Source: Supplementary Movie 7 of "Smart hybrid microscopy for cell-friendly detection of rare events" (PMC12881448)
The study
The authors build a microscope that watches living cells in low-dose phase-contrast while a neural network scores each image for a chosen rare event. When the score passes a threshold, fluorescence imaging is switched on alongside phase-contrast; otherwise it stays off, to spare the cells light damage.

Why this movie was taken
It is one of four example recordings with the network trained to find mitochondrial division sites. COS-7 cells (African green monkey kidney line) were stained with MitoTracker, a mitochondrial dye; no drug treatment is mentioned. Left: phase-contrast (gray), with above-threshold event score overlaid in orange. Right: MitoTracker fluorescence (magenta); the panel is black and labelled "inactive" when this channel is off. The paper identifies tubular organelles in phase-contrast as mitochondria; round ones may be lysosomes or lipid droplets, but are not marked here. Widefield, 63x oil objective, 37 °C, 1 frame per second, clock 0 to 35 s. Scale bar 10 µm.

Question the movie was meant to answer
Does the network's score in phase-contrast correspond to what the mitochondria do, in place and in time?

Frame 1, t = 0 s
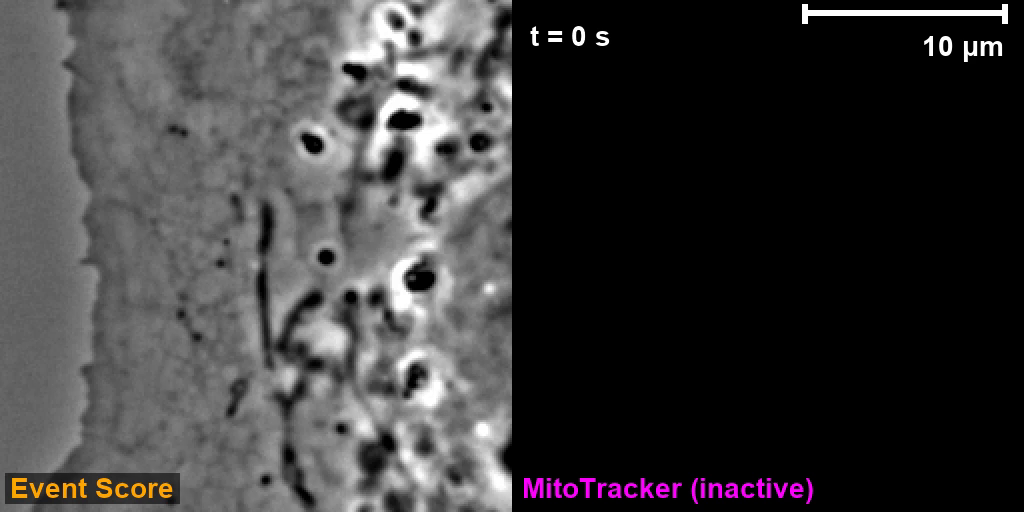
This is the thin margin of a COS-7 cell, where the cytoplasm is flat enough for single mitochondria to stand out in phase-contrast because their protein-dense contents delay light more than the cytosol. Mitochondria here form a network that constantly remodels. From other work, fusion relies on mitofusins and OPA1, while division usually begins where ER and actin narrow the tubule, after which the dynamin-related GTPase Drp1 assembles around it and constricts it. In U2OS cells, the cut came on average 76 s after a productive Drp1 punctum appeared, and most puncta led to no cut (PMC4755738). Division helps distribute mitochondria and separate off damaged parts. None of these proteins is labelled, so the movie can show only the organelle's shape and, once fluorescence starts, its MitoTracker-stained body.

At this moment the network is at rest as far as the detector can tell: no score exceeds threshold and the dye channel is off. One mitochondrion about 8 µm long runs parallel to the cell edge, with curved and possibly branched tubules beside it and dense round organelles, perhaps lysosomes or lipid droplets, crowding the thicker cell interior. The long tubule is thinner and paler about a third of the way along, between a thicker segment and a slender one. That could be an early constriction, ordinary variation in width, or two mitochondria lying end to end; one frame cannot distinguish these.

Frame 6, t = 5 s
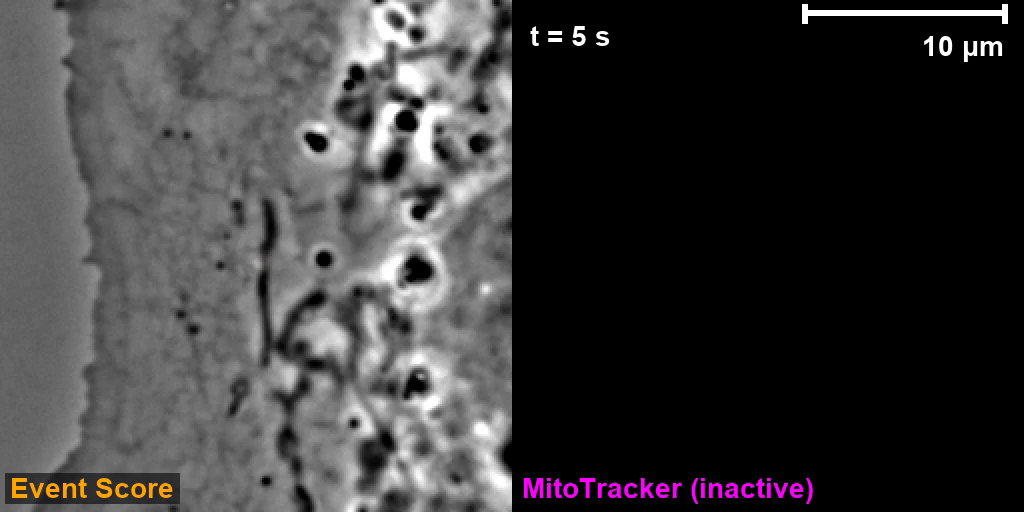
The long mitochondrion is being tugged while its thin site persists. Its thicker segment bends from 1 s, and at 2-3 s a point is drawn out sideways toward the cell interior from just short of its far end, which looks forked; at 3 s the point is continuous with a faint thread. The segment is still curved at 4 s and nearly straight by 5 s. A pull and release within seconds suits a motor hauling on the membrane along a microtubule, or a passing ER tubule dragging it, but neither is labelled.

The pale, narrow site stays put between the two segments throughout, which makes a passing variation in width less likely. The faint dark bridge there nearly vanishes while the segment is bent at 2-3 s, then recovers by 5 s to about a third of the segments' contrast, as at 0 s. A flexible neck or tether that stretches or tilts without breaking would behave so, though two abutting mitochondria remain possible. At 4 s the detector's score crosses threshold exactly here, for one frame, and is gone at 5 s with the dye channel still off. The score thus marks a plausible constriction, with no division visible yet.

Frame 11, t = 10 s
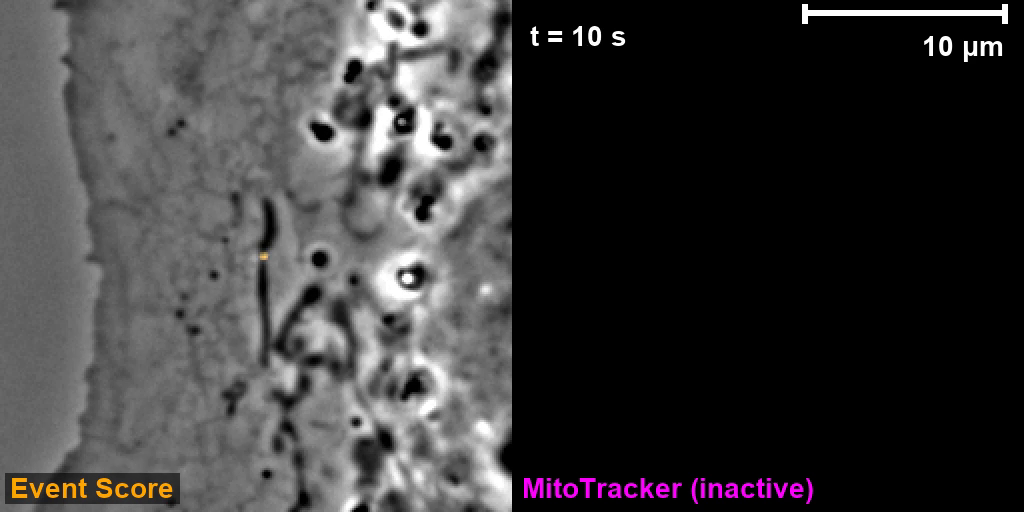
The thin site on the long mitochondrion now looks like a lasting constriction, although the tubule has not visibly divided. The detector's score returns faintly at 6 s, stays weak through 8 s, is strongest at 9 s and persists, somewhat weaker, at 10 s, always at the junction between the thick and slender segments. The one-frame signal at 4 s was therefore an early sign of something that lasts. The thick segment bows gently toward the cell interior, while the slender one becomes straighter and more even in width. Their facing ends stay aligned and do not draw apart, which fits a narrow membrane neck still joining them, but two abutting mitochondria cannot be excluded: a neck thinner than the resolution limit would look like a gap, the score overlay partly covers the site, and MitoTracker is still off.

A second tubule, the branched one, is remodelling faster without raising a score. At 4 s its dense swelling hung from the fork by a long thin neck. From 5 s the swelling rises toward the fork and opens into a pale-centred loop, and by 8-10 s it has become a side bulb beside a continuing, narrower tubule. The tubule may have been unfolding, or the swelling may have sprouted a branch. Thinness alone is evidently not what the detector responds to.

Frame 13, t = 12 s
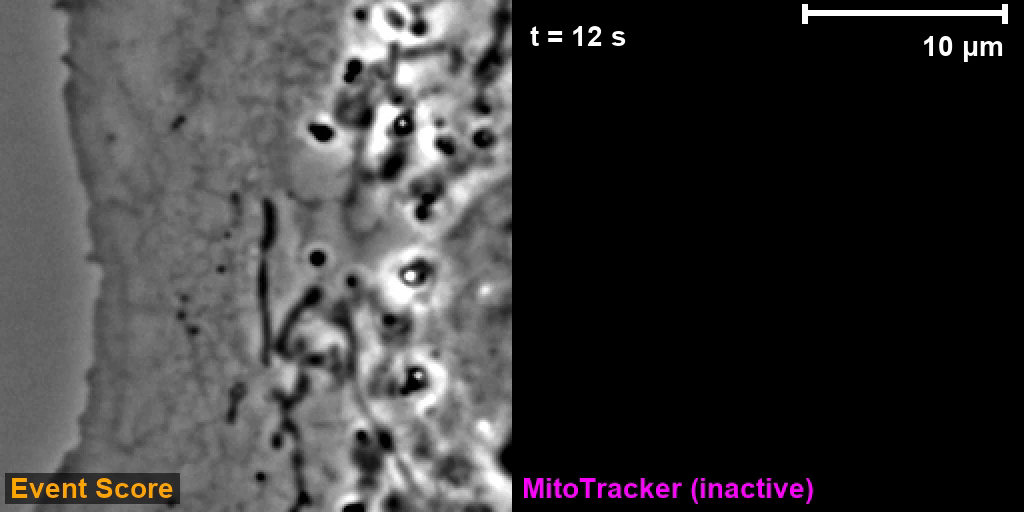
The constriction persists but has not visibly resolved into a division. The detector's score grows larger and brighter at 11 s than at 10 s, still exactly at the junction, then falls below threshold at 12 s. With the overlay gone, the site is exposed: the thick and slender segments taper to a short, pale, narrow junction, still nearly end to end. The score's disappearance therefore does not mean the neck has widened again; small changes in shape or contrast may be enough to carry it across threshold.

The thick segment, still bowed at 11 s, is straighter at 12 s, without drawing away from its partner. A change in pull along the tubule, or relaxation of a sideways force, could straighten it, but no motor or cytoskeleton is visible. A membrane neck that is narrowed but uncut remains the simplest reading. A completed cut with the ends still side by side would look much the same, and MitoTracker is not yet on to test matrix continuity.

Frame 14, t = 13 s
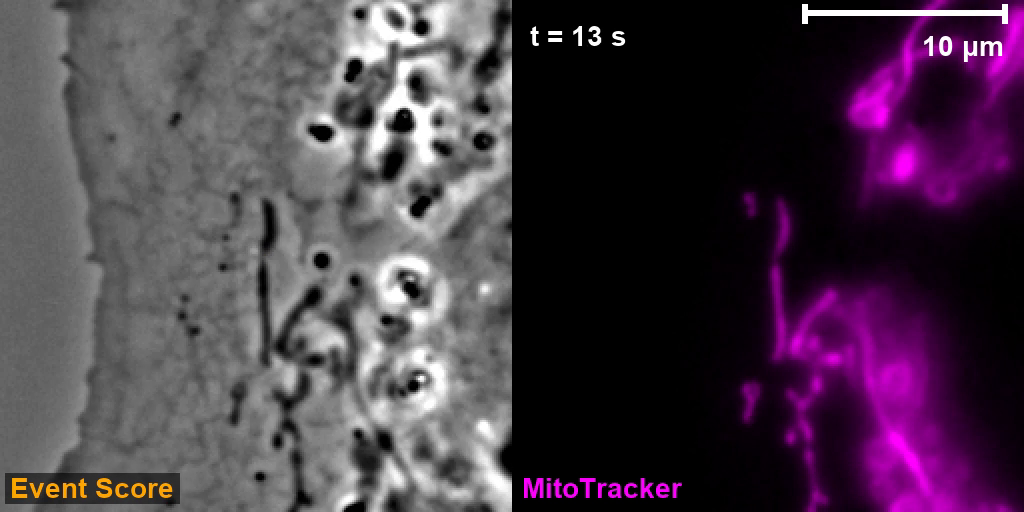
The long tubule is now confirmed as mitochondrial and strongly narrowed at the scored site, but it is still not demonstrably cut. MitoTracker comes on for the first time and fills both segments; between them the stain drops to a faint, narrow bridge exactly where the score peaked at 11 s. A thin neck with little matrix would look like this, but so would two just-separated ends whose blur overlaps, so one fluorescence frame cannot settle continuity. Phase-contrast shows the segments hardly moved since 12 s, and the score remains below threshold.

Both segments stain about equally, so neither looks obviously depolarized, though dye retention depends on the type of MitoTracker used. The curved and branched tubules nearby are also stained, and the branched one is beaded. The dark round organelle beside the long tubule and the small peripheral granules lack stain, which fits lysosomes or lipid droplets rather than mitochondria.

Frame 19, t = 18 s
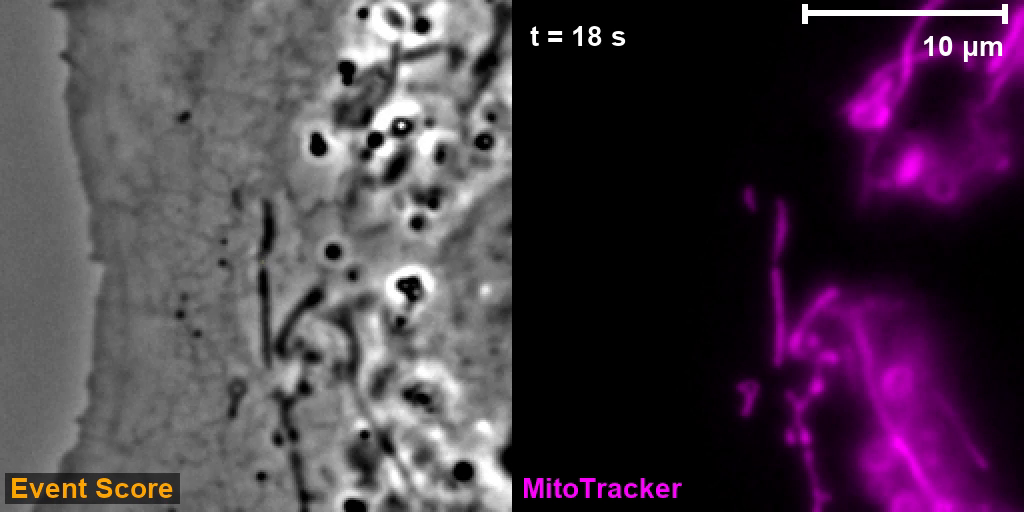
The constriction holds for another five seconds without a visible division. The detector's score returns at the junction at 14 s, persists through 17 s and all but vanishes at 18 s, while MitoTracker there stays at about 40% of its level in the two segments. The thick segment bends toward the cell interior around 14-16 s, then straightens by 18 s, but its lower end remains beside the slender segment, which barely moves. A thin, flexible membrane neck, or a tether between already separated ends, would let one segment swing this way. The score has now lapsed three times, at 5, 12 and 18 s, with the site still narrow, so its loss marks neither a completed cut nor recovery.

The movement is not confined to this site. A small stained mitochondrion near the cell margin straightens into a rod by 15-16 s and curls into a loop by 18 s, without dividing. In the thicker interior, a thin stained tubule about 4 µm long appears at 18 s where none was clear a second before. Its outer tip lies next to a dark round organelle that had apparently come away from a cluster at 15-16 s. The tubule may have been drawn out along the same track, or swung into focus. The unstained round organelle beside the long mitochondrion shifts about 0.7 µm inward, probably by motor transport or cytoplasmic jostling.

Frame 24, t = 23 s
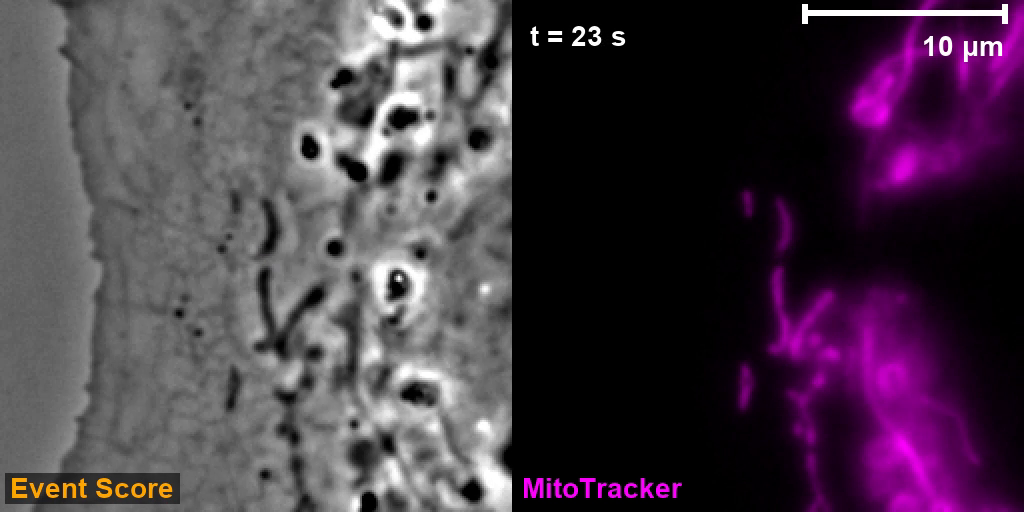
The long mitochondrion has most likely divided, in steps. As the thick segment folds into a sharp kink toward the cell interior at 19-21 s, its lower tip stays at the junction as if still held there, and the detector's score returns at that point. The MitoTracker bridge dims at 19 s, with the kink, from about 40% to 30% of the segments' brightness, and changes little up to 22 s. At 22 s the score is gone and, in phase-contrast, the kink has relaxed into a smooth arc whose lower end tapers into a faint tail pointing toward the cell margin, no longer in line with the slender segment's tip. A pale gap lies between them and persists at 23 s.

Loss of a tether would let a bent tubule relax this way, and the pull that made the kink may have helped break a neck already narrowed, probably by Drp1. Stain between the ends has not yet fallen to background, and their blur overlaps, so a thin thread could still connect them. Unlike the lapses at 5, 12 and 18 s, this loss of score coincides with visible separation.

The slender segment also bends. From 20-21 s its lower part bows against the neighbouring curved tubule to form a V, while its very tip flips outward toward the cell margin; overlap or contact cannot be told from fusion.

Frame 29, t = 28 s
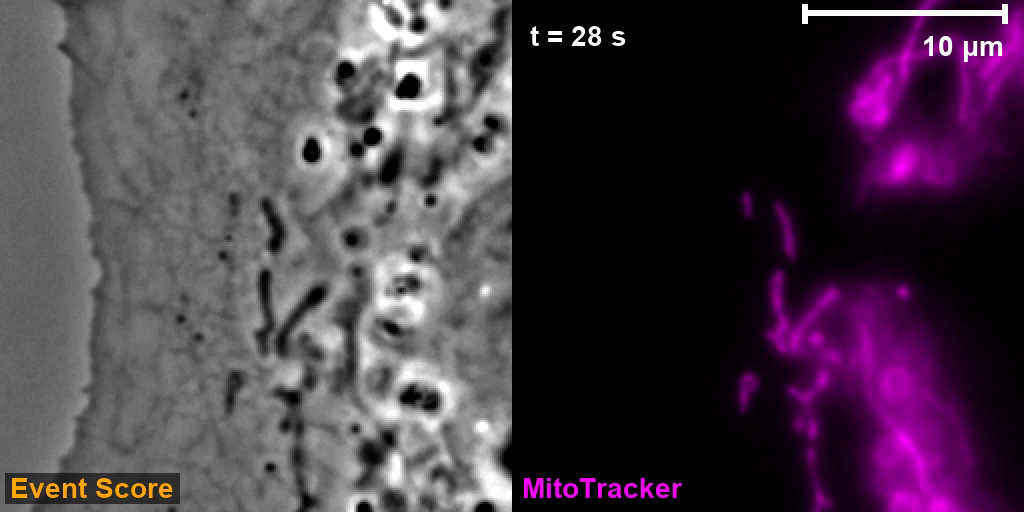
The division now becomes unmistakable: the thick daughter lets go of the junction and the two mitochondria move independently. At 24 s the thick daughter straightens, and its tapered lower end pulls back toward the cell interior into a blunt, foot-shaped tip, while the slender daughter's upper tip hardly moves. The stain between them, still about a quarter of the daughters' brightness at 24 s, falls to about a tenth by 25-27 s as the gap widens from 0.5 to 0.9 µm; it narrows again by 28 s. A last thread giving way, or just the ends drawing beyond each other's blur, would produce this. The detector's score stays off here for all five seconds, which fits a site with no constriction left. Both daughters remain stained, so neither shows an obvious loss of potential, with the earlier caveat about the dye.

The V comes apart: from 26 s a pale gap separates the slender daughter from the curved tubule, so their meeting was probably overlap or brief contact rather than fusion. The slender daughter's lower tip meanwhile folds back into a knob and then a hook. The small peripheral mitochondrion curls from a rod into a hook again from about 25 s. At 27 s a moderately strong score appears for one frame on the beaded tubule, at a thin stretch near a branch point, with no division visible there.

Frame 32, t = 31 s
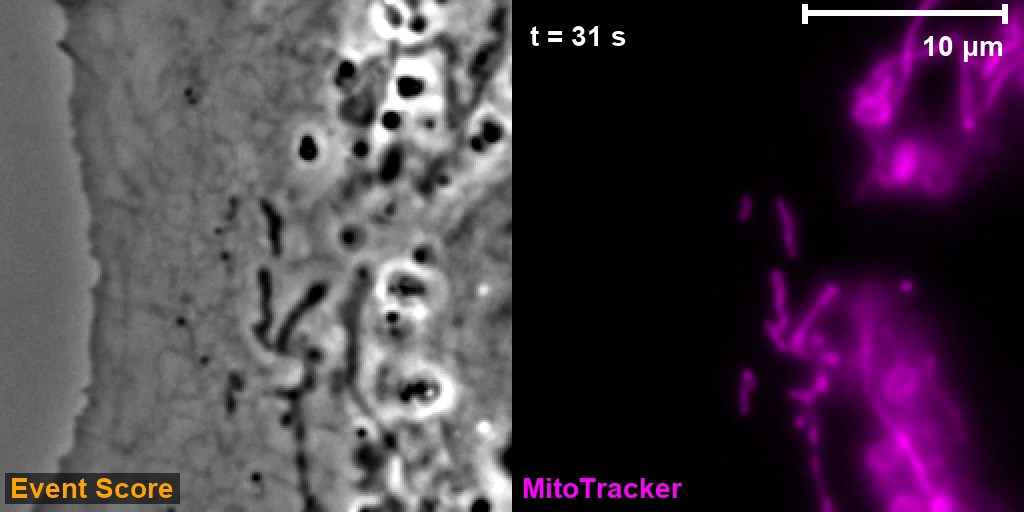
The two daughters stay separate, but their free ends are still being pulled about. At 29 s the thick daughter straightens and its blunt lower end is drawn into a point that extends beside the slender daughter's upper end. By 30 s the tip has drawn back a few tenths of a micrometre, though it remains slender, with a slight waist behind it, as the body bends again. Local traction by a motor or a passing ER tubule, followed by release, would stretch a free tip this way, though neither is labelled. The close approach does not rejoin them: MitoTracker between the ends rises only slightly at 28-29 s, as overlapping blur would make it, and is at its lowest by 30-31 s, so there is no sign of refusion.

The slender daughter's lower end meets the curved tubule again at 29 s, parts at 30 s and returns at 31 s, while its fold sticks out toward the cell margin as a barb. Such touching and parting favours brief contact or overlap over stable fusion. A transient "kiss-and-run" fusion is known from other work, but a uniform matrix dye cannot show exchange.

The score stays off throughout despite these shape changes. The beaded tubule that scored for one frame at 27 s shows no clear division.

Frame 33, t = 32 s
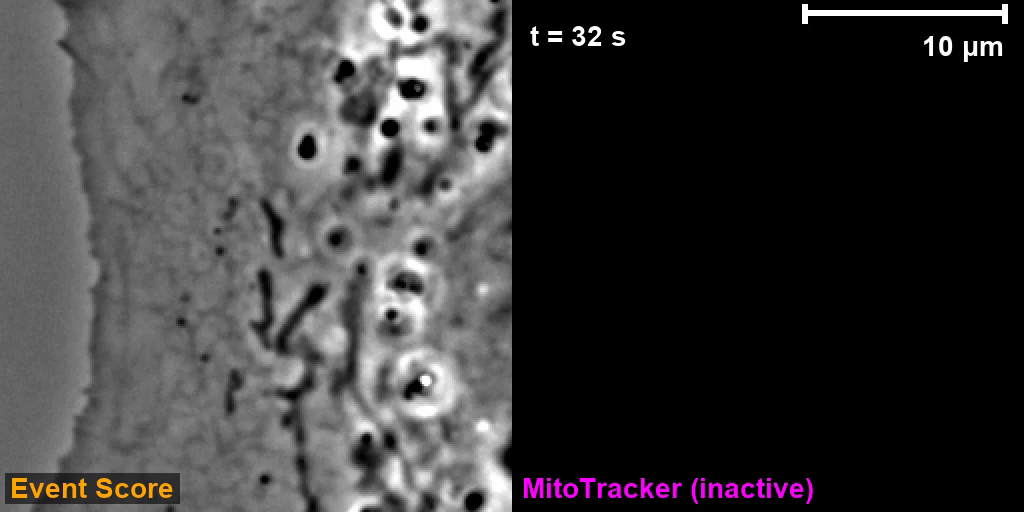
The two daughters remain apart as the microscope stops MitoTracker imaging. The dark fluorescence panel therefore reflects the channel switching off, not dye loss or depolarization. Phase-contrast still shows a pale gap between the thick daughter's tapered lower end and the slender daughter's upper tip, with no event score there. The fluorescence seen from 13 to 31 s thus covered the narrow neck, the separation and the early movements of both daughters, but missed the first constriction. From here, matrix continuity can no longer be checked.

The daughters change little in this second. The slender daughter's lower end stays close to the curved tubule, but contact cannot be told from overlap or fusion. Meanwhile, a dark round organelle inward of the thick daughter moves about 0.6 µm toward the cell margin. It made a similar jump at 30 s and partly undid it at 31 s, so it is going back and forth rather than travelling steadily. Opposing motors or cytoplasmic jostling would both do this. The division is over, while organelle movement continues.

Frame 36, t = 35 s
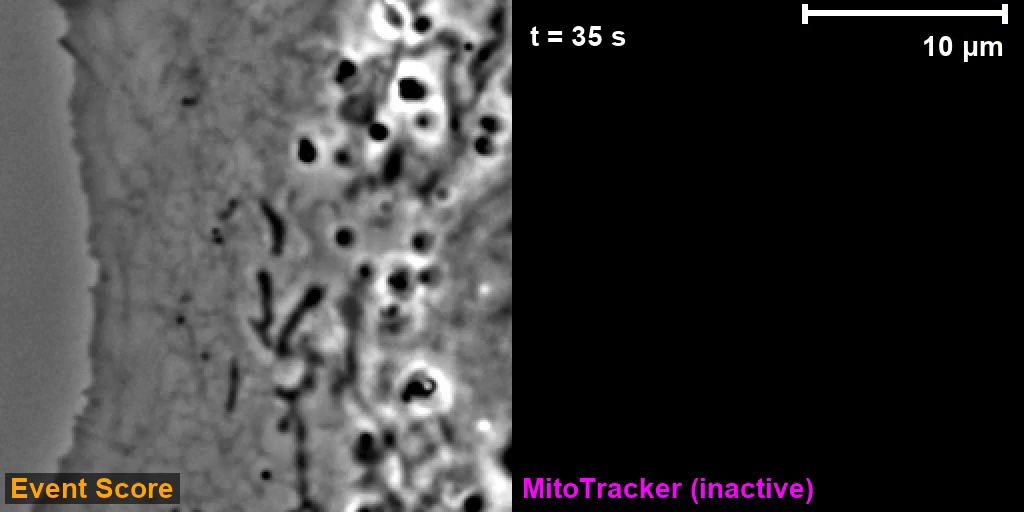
The two daughter mitochondria remain separate to the end, and the thick daughter's once pulled-out tip goes on relaxing. Its lower end, still slender at 32 s, becomes thicker and blunter as the body settles into a smooth arc by 35 s, as expected if local traction let go. The pale gap to the slender daughter widens slightly, from about 0.7 to 0.9 µm, and draws no score, although matrix continuity can no longer be tested. The small peripheral mitochondrion straightens from a hook into a rod by 34-35 s.

In the thicker cell interior, two clusters of dark round organelles each resolve into two bodies by 34-35 s. One of them already showed two lobes at 32 s, so touching or overlapping lysosomes or lipid droplets moving apart is the simpler reading, though fission of one organelle is possible. Neither draws a score, which fits a detector tuned to mitochondrial shape.

For this one division, the score matched the place. It first appeared about 15 s before the stained bridge dimmed and 18 s before visible separation. It therefore reported constriction intermittently rather than timing the cut.

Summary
Mitochondria in this thin COS-7 margin are flexible, motile tubules that divide when a local constriction ends in scission. From other work, ER and actin narrow the tubule and Drp1 constricts it; none is labelled here. The roughly 8 µm mitochondrion near the cell edge already had a thin site at 0 s. This site persisted while the thicker segment was tugged and bent, and the event score appeared there at 4 s, then on and off until 21 s. MitoTracker, on from 13 to 31 s, filled both segments but dropped to about 40% between them. The bridge dimmed to about 30% at 19 s, as the thick segment kinked sharply with its tip held at the junction. The segment relaxed into an arc at 22 s with the ends visibly apart, and at 24-25 s its tip pulled back and the gap darkened to about 10%. The daughters moved independently and stayed apart to 35 s, both stained while the channel was on. The thick daughter's tip was drawn out at 29 s, drew back by 30 s and was blunt again by 35 s.

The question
Partly answered. In place, the correspondence is clear: the score marks the same junction from 4 s onward, MitoTracker shows the narrow bridge there, and the ends part there. In time, it is looser. The score first appears 15 s before the bridge dims and 18 s before visible separation, lapses at 5, 12 and 18 s while the site is still narrow, and stays off there from 22 s. It therefore reports constriction rather than the moment of scission. Limits are a single division, no fluorescence before 13 s, a neck below resolution that could have been cut earlier, and a one-frame score at 27 s on the beaded tubule without visible division. In Supplementary Movie 8, the longest-lasting score (21-34 s) sits beside a round organelle where the tubule stays whole; the tubule parts at another site, scored at 17-20 s and again at 37 s, one second before the gap. A score is thus not specific for a site about to divide.

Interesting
1. The bridge dimmed as the thick segment kinked, and the segment relaxed about 3 s later. Pulling may help break a Drp1-narrowed neck, although relaxation could simply follow scission, and a matrix dye could also dim because only the inner compartment constricts, as seen before division in neurons (PMC5472732). Confidence is moderate for the sequence, low for the cause. Test: image Drp1, outer membrane, ER and microtubules together, and compare separation timing after brief nocodazole or motor inhibition.

2. The branched tubule remodelled at 5-10 s, from a dense swelling on a thin neck to a looped side bulb, and was beaded by 12 s, before MitoTracker imaging, without clear division. This could be tension-, calcium- or osmotically driven pearling, which other work finds reversible and linked to mtDNA-nucleoid spacing (PMC13627768), or simple unfolding. Confidence is high for the shape change, low for mechanism. Test: label nucleoids, calcium and inner membrane, with a phase-contrast-only control.

3. The slender daughter's lower end repeatedly met and left the curved tubule (about 21-31 s). This could be overlap, tethering or kiss-and-run fusion. Confidence is moderate for transient proximity, low for fusion. Test: photoactivate a matrix GFP in one partner and look for transfer, with and without mitofusins.

